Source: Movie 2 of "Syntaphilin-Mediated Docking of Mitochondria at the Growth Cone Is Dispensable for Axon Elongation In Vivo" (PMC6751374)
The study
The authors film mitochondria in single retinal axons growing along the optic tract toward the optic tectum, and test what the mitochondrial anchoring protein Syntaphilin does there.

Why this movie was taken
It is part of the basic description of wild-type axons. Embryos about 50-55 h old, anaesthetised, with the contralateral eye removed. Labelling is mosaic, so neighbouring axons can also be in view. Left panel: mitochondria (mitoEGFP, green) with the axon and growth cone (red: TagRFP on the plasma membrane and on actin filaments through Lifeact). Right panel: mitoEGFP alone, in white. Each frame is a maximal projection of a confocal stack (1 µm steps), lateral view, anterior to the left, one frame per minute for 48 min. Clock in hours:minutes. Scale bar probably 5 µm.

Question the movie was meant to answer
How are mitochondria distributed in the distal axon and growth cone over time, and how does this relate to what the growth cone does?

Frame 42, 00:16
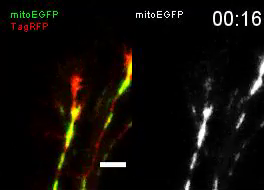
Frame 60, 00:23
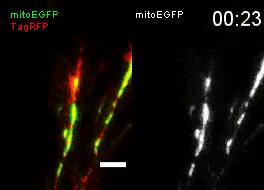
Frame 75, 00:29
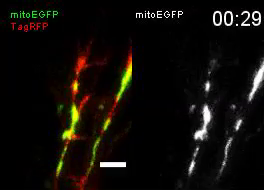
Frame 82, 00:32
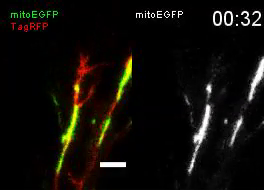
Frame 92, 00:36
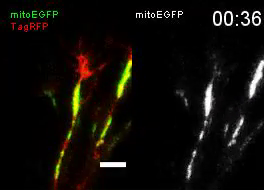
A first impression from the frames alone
One advance mitochondrion holds a place where the old terminal shrinks to a swelling and the main mass later gathers. Seen: a compact mitoEGFP body enters the terminal by 00:19, slips back slightly, and stays within about 2-3 µm until about 00:33 while membrane and actin move on. The old terminal narrows around it into a varicosity-like swelling. The main mass gathers at the same place at 00:34-00:36, then passes it at 00:37. Inference: the place may be a temporary docking site or the end of usable microtubule track, or the organelle may help stabilise that piece of membrane as shaft. Persistence of one organelle is not certain with one-minute sampling and a projection.

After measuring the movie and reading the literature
A leading mitochondrion lingers where the terminal narrows
In one growing fish nerve fibre (one event) a small patch of mitochondrial signal stayed within about 2 µm for 15 minutes while the fibre tip moved on, and the bulk of the mitochondria later moved up through that spot; this fits the paper's known pattern of an advance group and a lagging main group, and nothing here shows that the spot is special.

What cannot be shown comes first. There is one event in one axon, no microtubule label and one image a minute, so neither a docking site nor a role in stabilising the shaft can be tested here.

A growing retinal axon keeps most of its mitochondria in a cluster behind the growth cone, and small groups run ahead of it. The first reader proposed that one advance mitochondrion held a place while the terminal shrank around it, and that the main mass later gathered there.

The hold is real. A compact body enters the terminal at minute 18-19 and is present in 15 of 15 stills to minute 33, with its centroid within 1.8 µm. The tip moves on, and from minute 26 a thin neck separates it from a swelling around the body. Body and swelling both end up further back, but only loosely together, while the main-axon signal registered slightly forward. The terminal was already wide there before the bright body came, so the body need not have made the swelling. Brightness jumps and a 1.3 µm step between minutes 20 and 21 leave open whether it is one organelle.

The gathering needs correction. At minutes 34-36 the front of the main mass joins the body, but its peak is still behind. The mass fills the swelling at minutes 38-40 and then rests longer further forward, at minutes 42-46. Its slow crossing at minutes 37-40 fits a preferred site, and so speaks against my reading. But the mass had itself been parked for about 20 minutes, and on one thin axon it must cross the spot.

Two of five other movies have a long-lived advance signal. In the pausing axon it finally moves back to the main mass. In the Syntaphilin mutant it stays near one level, with jumps and dim stretches, for about 25 stills; the strong signal that follows sits first 4-5 µm behind, later within 1-2 µm. So Syntaphilin is not needed for a long stay, but one mutant axon cannot show that it has no effect. In the paper, mutant pioneering clusters are smaller and present for a similar share of the time.

The paper already reports the advance clusters, the lagging mass and its repositioning, and Figure 2A appears to show this recording with the separate body at 00:24. I did not find the overtaking of a held cluster described in the text. In Drosophila, docked mitochondria advance with the growth cone.

I read this as a pioneering cluster left in a piece of terminal that became thin. Photoconversion with labelled microtubules, over many axons, would decide it.

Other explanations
1. Local docking site or end of usable microtubule track. For: 15 stills within 1.8 µm; the mass peak takes min 37-40 to cross the spot. Against: the body shifts by 1-1.7 µm; the mass has a longer stop further on; one event; no microtubule label. About 0.12.
2. Syntaphilin needed for the hold. For: the paper finds a smaller pioneering cluster area and more mitochondria leaving the growth cone in mutants. Against: 1 of 1 mutant movie examined in detail (s10) has advance signal near y 112-122 in most stills from about 11 to 35, with jumps at stills 15, 20 and 25-35 dim; mutant presence in time is not significantly different (Fig. 8F). Not needed for a long stay; a contribution is not excluded. About 0.05.
3. The organelle stabilises the membrane as shaft. For: swelling and body coincide. Against: the red was already wide at y 70-86 in min 17-18, before the bright body was there. Cause untested. About 0.05.
4. Different mitochondria taking turns. For: signal jumps and the 1.3 µm step. Against: one compact signal in every still. Untested, and compatible with the best reading or with rival 1.
5. Artefact. Against: small field drift, no loss of total signal, green/red ratio at the tip only 0.06-0.18, 49 distinct stills. About 0.03.

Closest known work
Nearest: PMC6751374 (source, opened). Same: small advance cluster, lagging main cluster, later reposition. Left as new: only the detail that in one axon the cluster stayed about 15 min in a swelling after the tip had moved on.
PMC3823856 (opened, passages): docked mitochondria as markers of the axon framework in Drosophila; they advance with the growth cone. Same: a stationary mitochondrion read against the framework. Differs: ours stays or slips back while the tip advances.
PMC5544698 (opening of abstract only, not opened): bulk forward movement of microtubules and docked mitochondria; would differ in the same way.
PMC6966497 (opening of abstract only, not opened): boutons with mitochondria are more stable, in mouse cortex; a distant parallel to the stabilisation idea.
Searches in checks returned no paper with the hold-and-gather claim; these match titles and abstracts only.

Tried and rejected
Field drift as the main cause of the slip: rejected, though up to 0.25 µm of it in min 30-33 may be drift (the first attempts failed on code errors). Bleaching as the cause of the body's dimming: total mito signal rose. Red bleed-through: tip ratio 0.06-0.18. Gathering at min 34-36 at the same place: rejected by the peak positions. Not run: chance test of stopping places, since there is one clean event. Limits: many pixels saturate; y positions are not corrected for axon slope; kymographs of other movies take the brightest pixels per row without straightening, and their still counts (52, 101, 127, 166) are not exact minutes; s10 numbers in a check are still indices, roughly one per minute.

